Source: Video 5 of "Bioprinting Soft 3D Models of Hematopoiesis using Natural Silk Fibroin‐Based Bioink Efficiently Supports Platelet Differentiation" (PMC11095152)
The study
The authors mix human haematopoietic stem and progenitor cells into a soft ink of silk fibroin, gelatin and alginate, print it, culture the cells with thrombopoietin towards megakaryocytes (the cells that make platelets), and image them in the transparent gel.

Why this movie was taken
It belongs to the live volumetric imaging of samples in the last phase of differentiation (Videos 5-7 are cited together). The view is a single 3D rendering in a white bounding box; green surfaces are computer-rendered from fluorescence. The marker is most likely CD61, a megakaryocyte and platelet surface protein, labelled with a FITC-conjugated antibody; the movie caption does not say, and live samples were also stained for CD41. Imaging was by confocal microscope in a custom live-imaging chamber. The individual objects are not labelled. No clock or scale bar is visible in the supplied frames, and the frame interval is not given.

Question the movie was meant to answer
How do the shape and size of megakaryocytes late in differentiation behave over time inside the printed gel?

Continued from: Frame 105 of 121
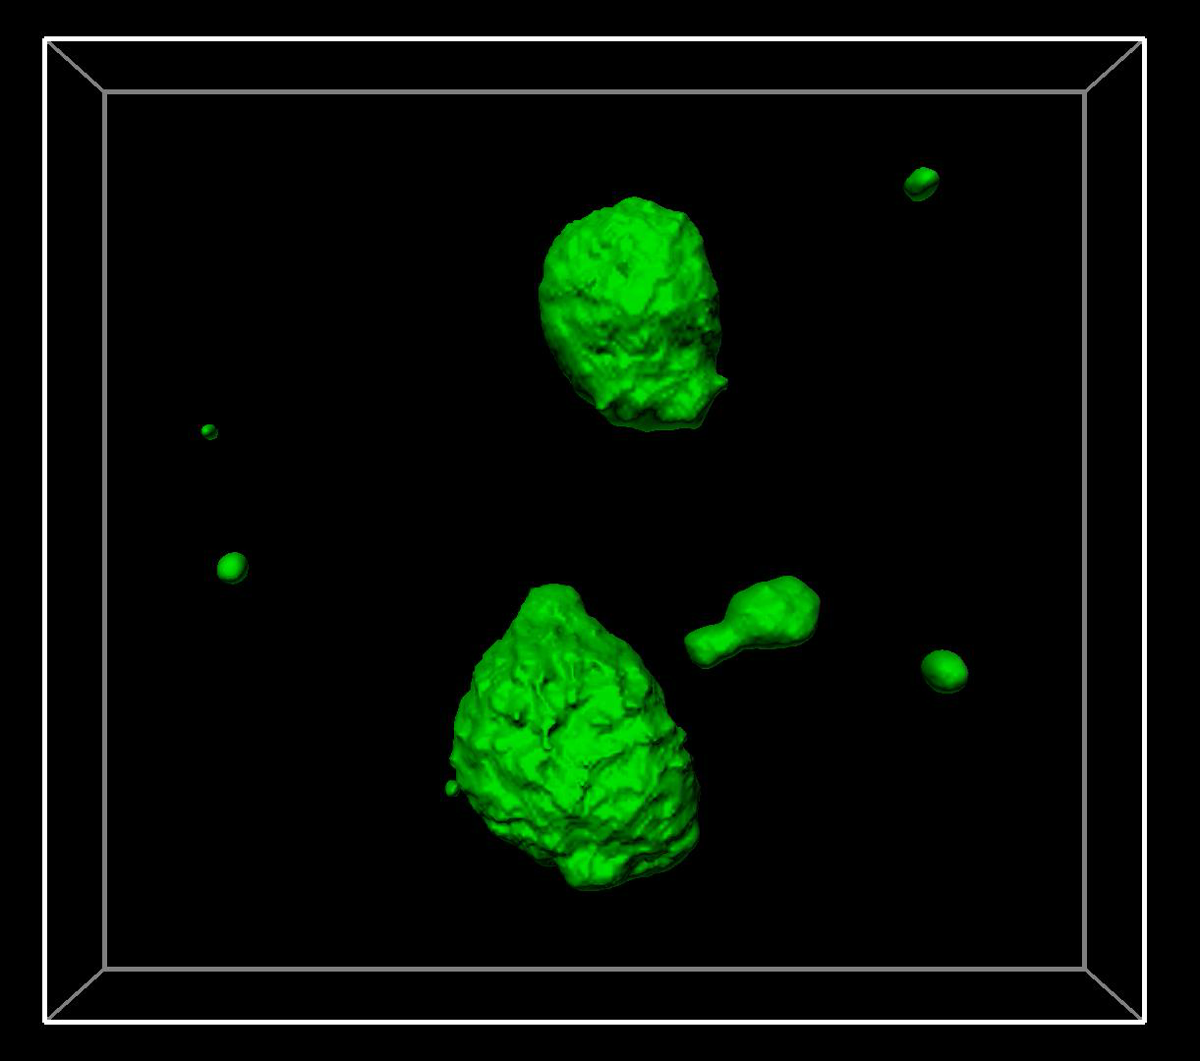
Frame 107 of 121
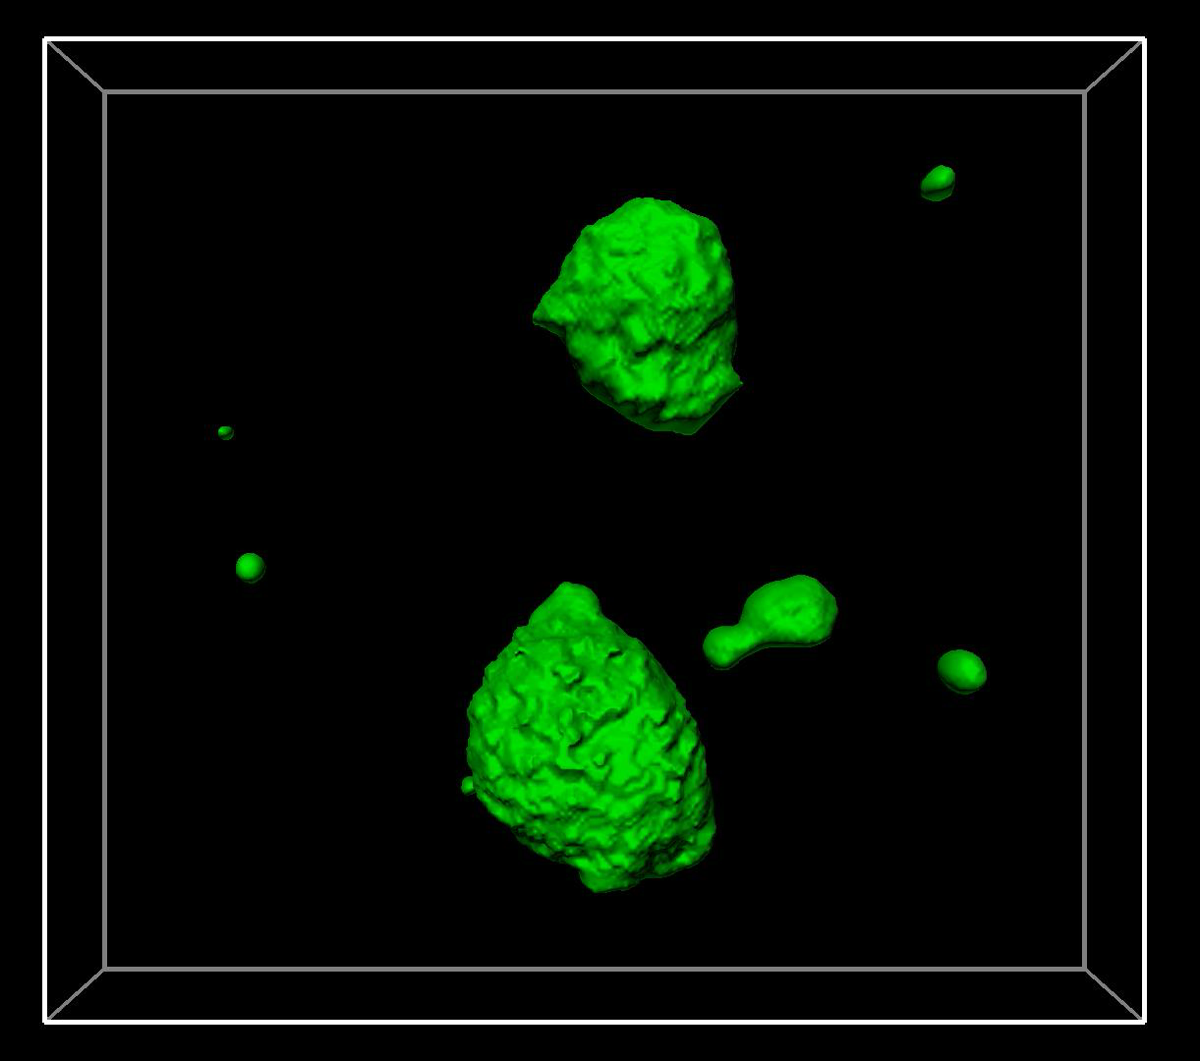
The smaller megakaryocyte protrudes again from the flank facing away from the dumbbell fragment, near where its earlier lobe was withdrawn. A small nub appears first, then grows in the next step into a pointed, broad-based projection, while the membrane beside it draws in. It reaches outward against the shared drift, so the cell itself has deformed. A recurrence here suggests a persistently weak or active cortical site. The tapered tip fits a smooth pressure-driven bleb less well, and favours actin-driven protrusion or membrane held by an adhesion to the gel, though the marker cannot show either. It is too short to call a proplatelet. The bud near the pole facing its neighbour blunts, then sharpens again, and a peak and nearby speck at the far end vanish within a frame.

The larger cell's knob regains a slight shoulder without lengthening, so its neck loss was not lasting. The fragment's smaller end looks rounder and its waist clearer, as once before, but the halves stay joined.

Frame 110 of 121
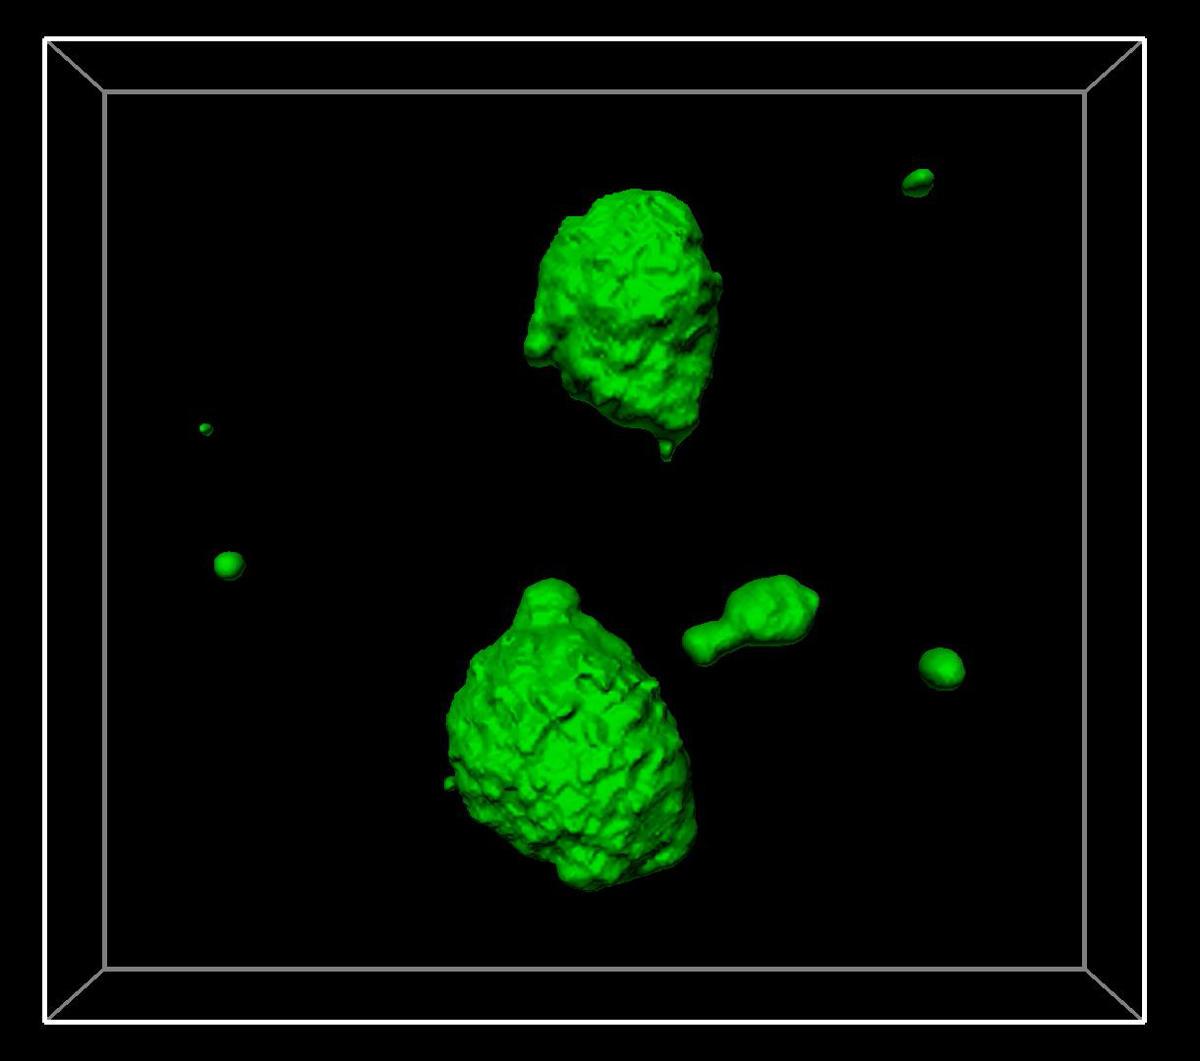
The smaller megakaryocyte grows a tiny thin process from the pole facing its neighbour. As the bud on the fragment's side blunts and is withdrawn, a stub appears at the pole itself, becomes a small club, then narrows to a short stalk on a drawn-out base. Persistence over three frames favours a real protrusion over flicker. Its shape could be a very early proplatelet, a filopodium-like extension or a bleb retracting on a membrane tether; the surface marker cannot tell these apart, and nothing has detached.

On the flank away from the fragment, the pointed projection rounds into a knob, sinks, then bulges again nearer that pole. This rounding weakens my preference for an actin-driven or adhesion-held tip and suits repeated blebbing better, though slight rotation could contribute.

The larger cell's knob flattens, then rounds above a clearer neck without much lengthening. The dumbbell fragment gains a small point on its outer end, perhaps local membrane deformation, but stays joined at a waist that does not tighten.

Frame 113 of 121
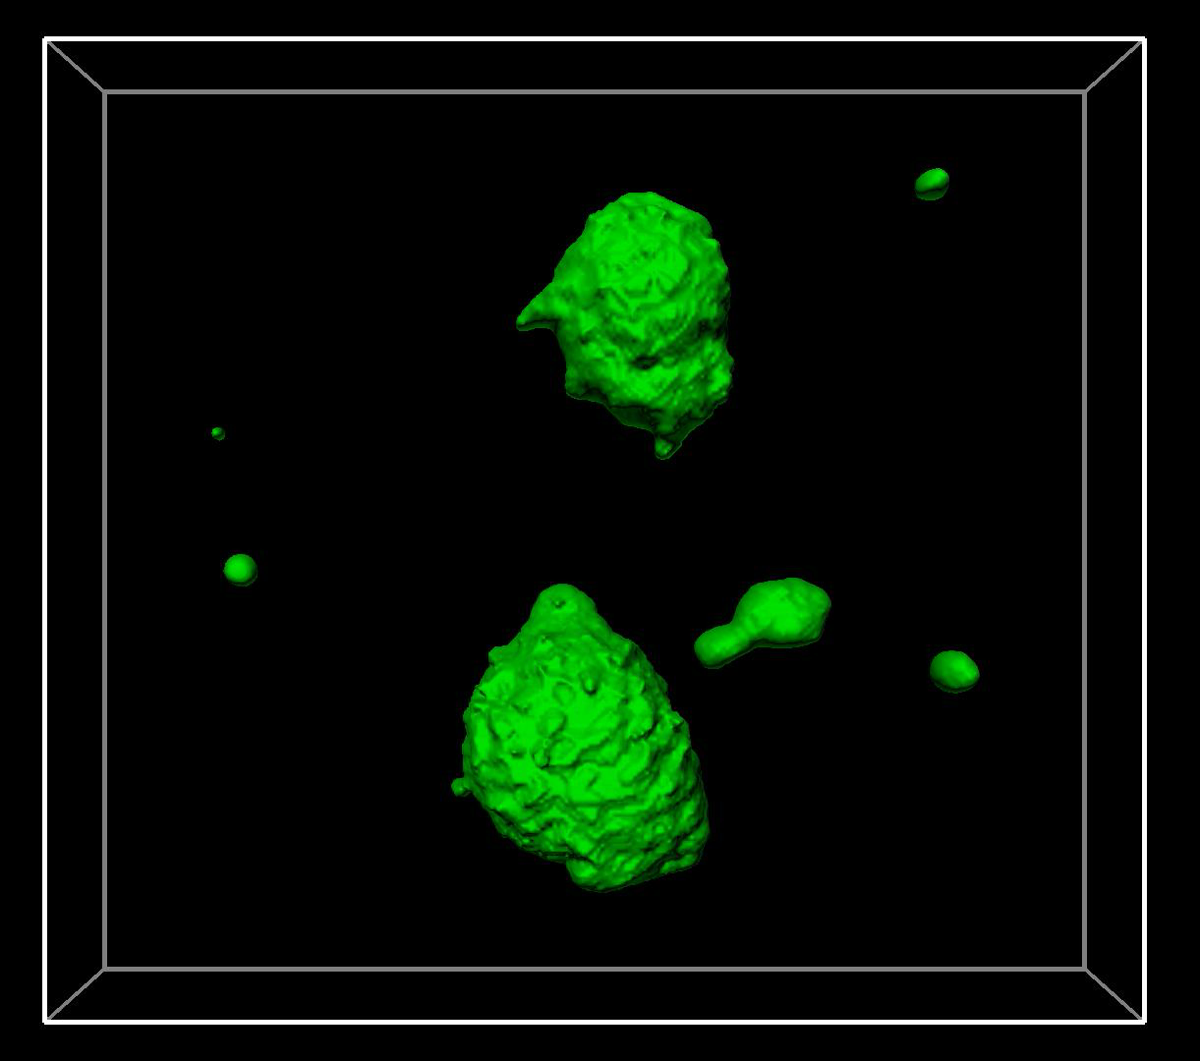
The smaller megakaryocyte grows a slender process from the flank facing away from the dumbbell fragment, about as proplatelet-like as the finger it made earlier beside the pole facing its neighbour. That flank first smooths as the old knob is withdrawn. Within one frame it then extends a tapering process with a thin, bent tip, which next becomes a shorter, broad-based spike. Microtubule-driven extension could begin this way, but the quick loss of the thin tip fits a retracting membrane tether or actin-driven protrusion at least as well. Rotation bringing it into view is also possible.

The stalk at the pole facing its neighbour shrinks to a point, disappears, then returns as a tiny club. Its earlier persistence therefore did not mark steady growth, and an early proplatelet there is less likely than repeated short-lived protrusion.

The larger cell keeps its knob without lengthening, and the fragment stays joined at an unchanged waist. Neither cell visibly releases a particle.

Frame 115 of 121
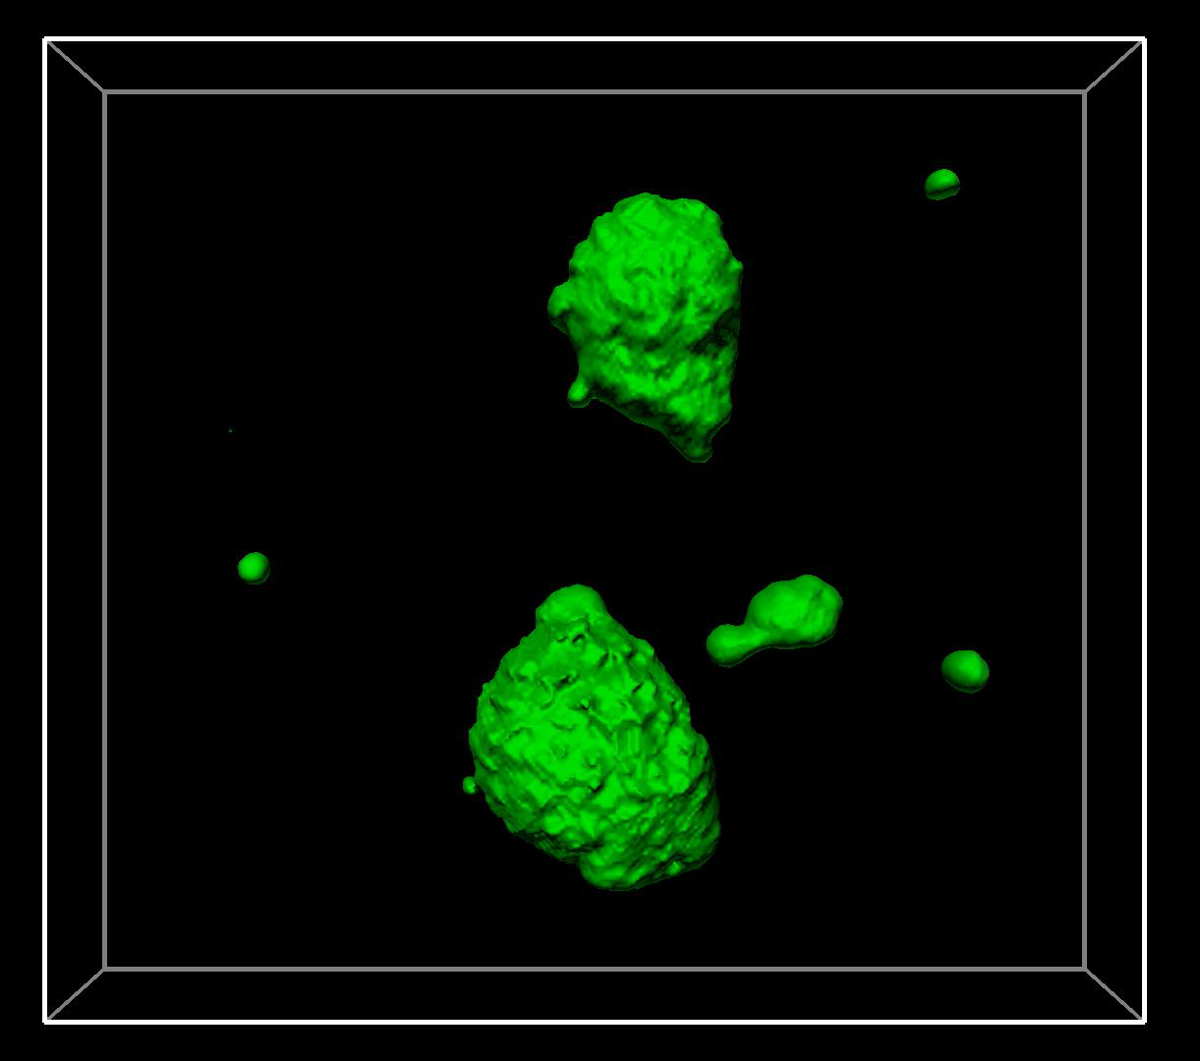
The smaller megakaryocyte pulls in the spike on the flank facing away from the dumbbell fragment. In one frame the spike collapses into a broad shoulder, and in the next only a rounded knob remains. Its tip moves inward by more than the shared drift, so this is probably true withdrawal, although rotation could contribute. Such a short life makes an early proplatelet unlikely and favours a bleb or actin-driven protrusion drawn back by cortical contraction.

The same cell also redirects its activity at the pole facing its neighbour. The tiny club there disappears, then the pole tapers to a blunt point on the fragment's side, while a small club-shaped bud grows from the opposite corner. Protrusion and withdrawal are therefore happening together at several cortical sites, and the new bud is still attached.

The larger cell keeps its knob without lengthening. The fragment's smaller end looks rounder above a clearer waist, as it has before, but the halves stay joined.

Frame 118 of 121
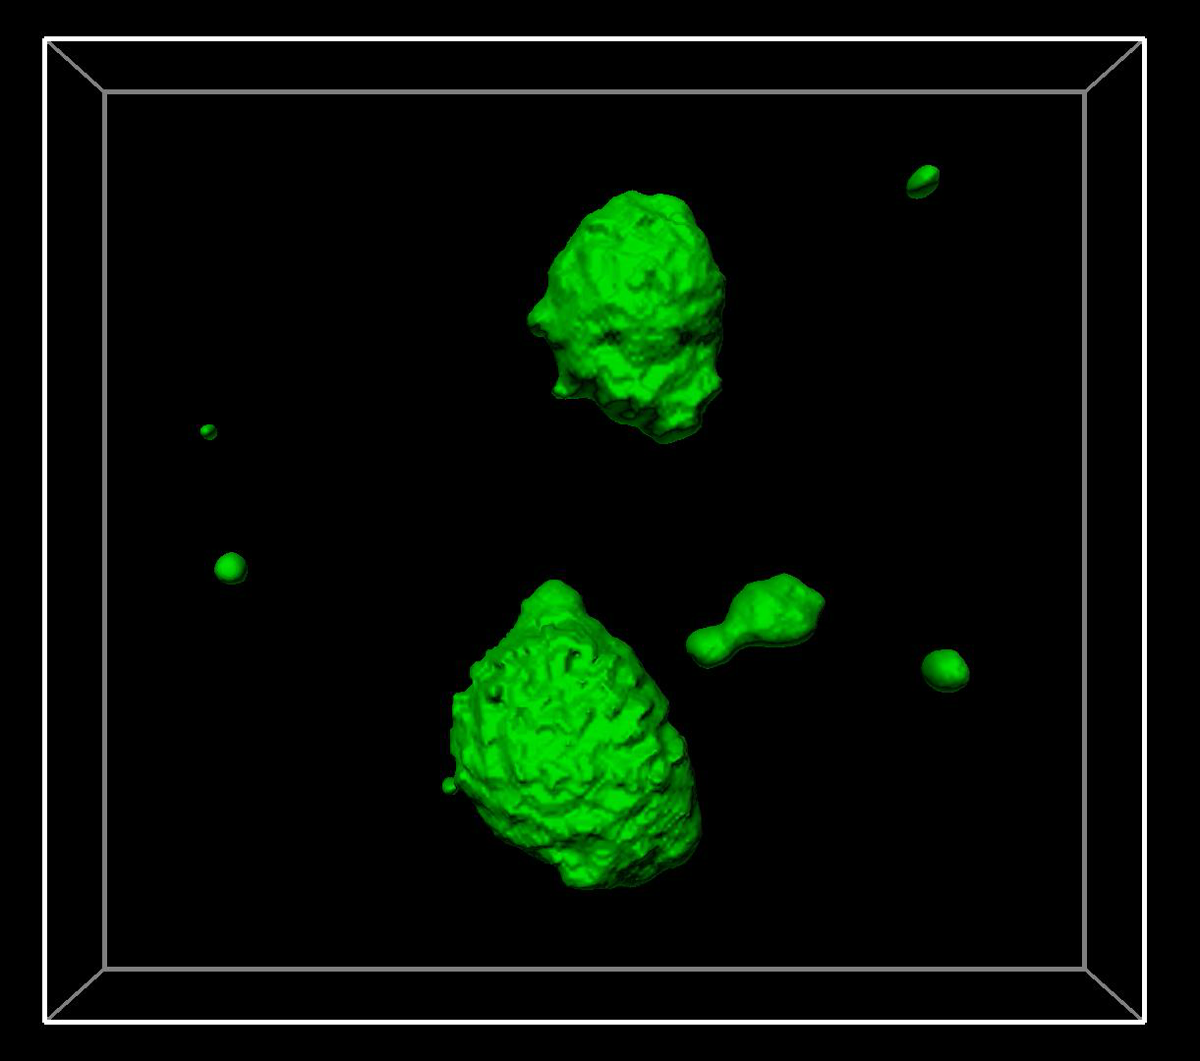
The smaller megakaryocyte withdraws the tapered point at the pole facing its neighbour, so that extension also failed to mature into a process. The point first breaks up into two small attached nubs, then both merge into a broader, blunter end that holds into the current frame. Nubs like these could be small blebs or membrane gathering as the cortex contracts. Nothing is left beyond the pole, so no particle was visibly shed.

The same cell's other two sites stay active. The club-shaped bud at the opposite corner shrinks, becomes a blunt corner, then sharpens into a small attached tip. The flank knob sinks into a broad bulge and protrudes again, fitting repeated blebbing at a weak cortical site, although slight rotation could contribute.

The larger cell's knob tapers, then rounds without lengthening. The fragment keeps its waist, while a small outer corner returns. A distant speck that had almost faded out returns to its usual size, so it lies near the detection threshold and is not evidence of release.

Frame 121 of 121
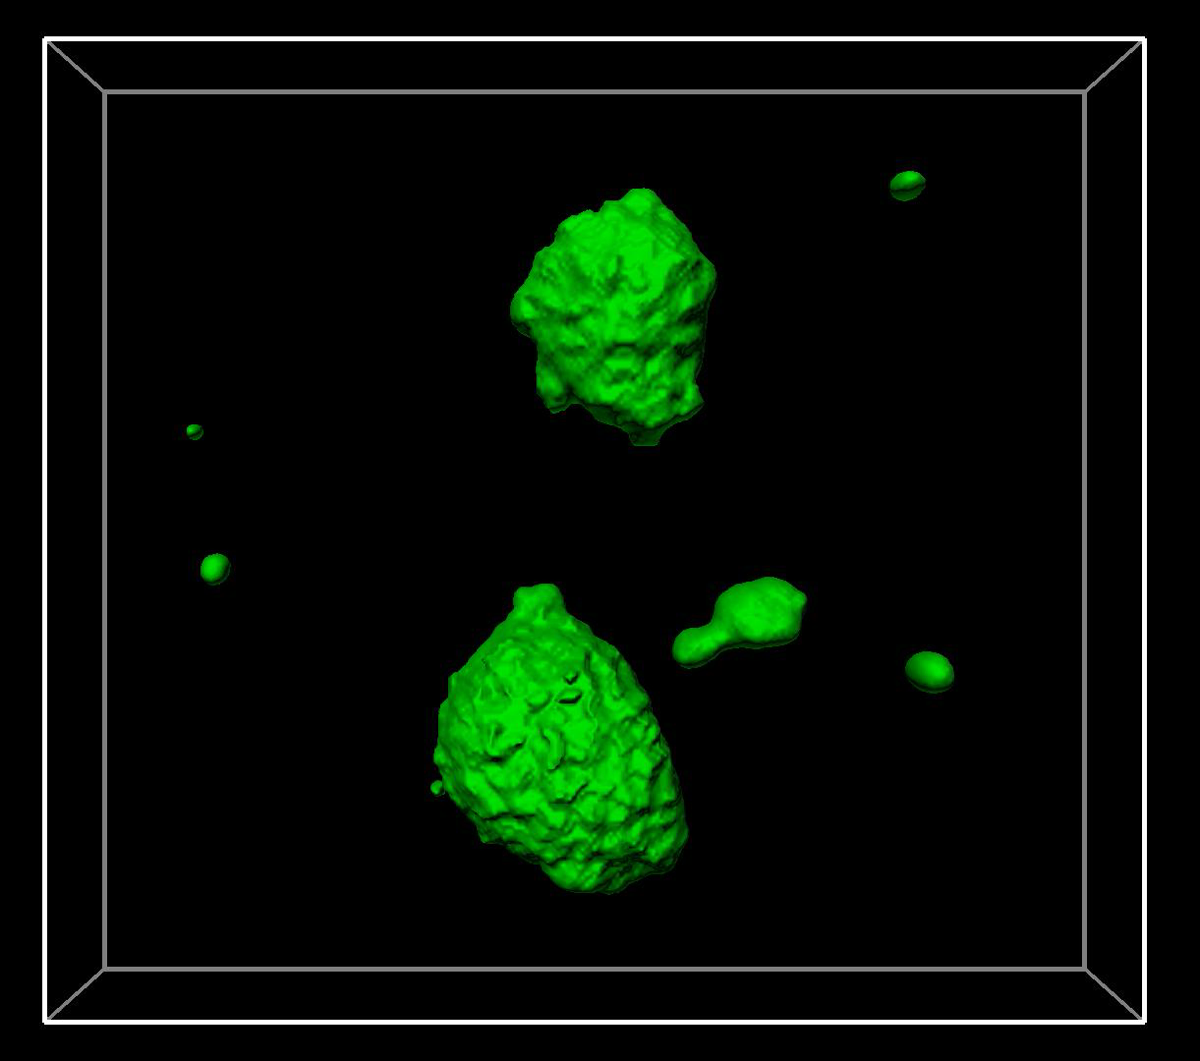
The smaller megakaryocyte is still extending and withdrawing short processes as the movie ends. The tip at its corner away from the dumbbell fragment shoots out as a thin spike, shortens into a club beside a deep notch, then becomes a blunt lobe, too brief for a growing proplatelet. At the pole facing its neighbour, a nub gives way to a bead touching the cell at most by a fine neck, then to a short, flat-ended stub. The bead was probably the stub's tip on a thin tether, drawn back in. Release followed by movement out of the imaged depth is possible, but no free bead remains. The flat end may be cut by the volume boundary.

The larger cell's knob becomes squarer without lengthening, and the fragment remains joined. Over the movie, these cells remodel actively in gel: one probably shed a proplatelet-like fragment, while the other's many protrusions proved mostly reversible.

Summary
Megakaryocytes make platelets by pushing reserve membrane outward as proplatelets; in other work, microtubule sliding drives elongation (PMC6194603) and actomyosin shapes the cortex. The surface rendered here probably follows CD61 on the plasma membrane, so it shows only the resulting shape. Two compact, oval cells start without processes (frame 1). The smaller one builds blunt lobes at its far end from about frame 15 and has withdrawn them by frame 71. The larger one abruptly shows a curved, swollen-tipped process at frame 35. Process and cell body both look larger at frame 41, and the process separates as an unequal dumbbell at frame 52, rejoins by a fine neck at 55, and stays apart from 56. That piece remains undivided to frame 121, while its parent keeps a short, blunt knob. After a quieter phase around frame 83, the smaller cell becomes active again from frame 91, making short fingers, buds and spikes near its near pole and flank (frames 92–121). Most are soon withdrawn. No frame interval is given, so durations and rates in minutes are unknown.

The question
Partly answered. Late megakaryocytes in this gel do not hold a fixed shape: they remodel locally while their cell bodies stay largely in place. The larger cell probably formed and shed a proplatelet-like piece (frames 35–56), whereas the smaller cell's protrusions were mostly reversible (frames 15–71 and 91–121). Apparent size changes too. The smaller cell's outline grows by about 40% to frame 47, then loses most of that gain by frame 73. The larger cell body's outline jumps by about a fifth between frames 40 and 41, then slowly declines. Outline is not volume: the larger cell's cut face shrinks in that same step, so a depth shift may explain part of it, and there is no scale bar. The surface threshold could also hide a thin tether to the fragment. In a companion movie (Video 6), another cell extends long, branched processes and its plotted volume roughly triples, so two cells cannot establish typical behaviour. Without another gel for comparison, the ink's effect cannot be judged.

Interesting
1. The dumbbell fragment stays in one piece from frame 56 to 121. Its waist thins by about a fifth, but so does its smaller end, and an isolated body also fades by about a tenth, so this is not clear constriction. It may be a stalled platelet intermediate lacking the shear that aids release; persistence is clear, identity and full separation moderately likely. Tubulin imaging, a sensitive membrane dye and gentle perfusion would test this.

2. The neighbours differ: the larger cell makes one lasting process and a stable knob (frames 56–121), the smaller many brief protrusions. This could reflect maturity, or early apoptosis in the blebbing cell. The contrast is clear, its cause a guess. DNA content, tubulin and caspase or annexin V reporters, across many cells, would separate these.

3. The smaller cell's main activity shifts from its far end (frames 15–62) to its near pole and flank, where fingers and buds recur (frames 92–121). A stalked bud at frame 28 and passing specks suggest that flank was weakly active earlier. Local cortical weakness or gel adhesion could select these sites; I am moderately confident of recurrence, less so of mechanism, because rotation may contribute. Actin and myosin reporters, myosin inhibition and gel-embedded beads would help.

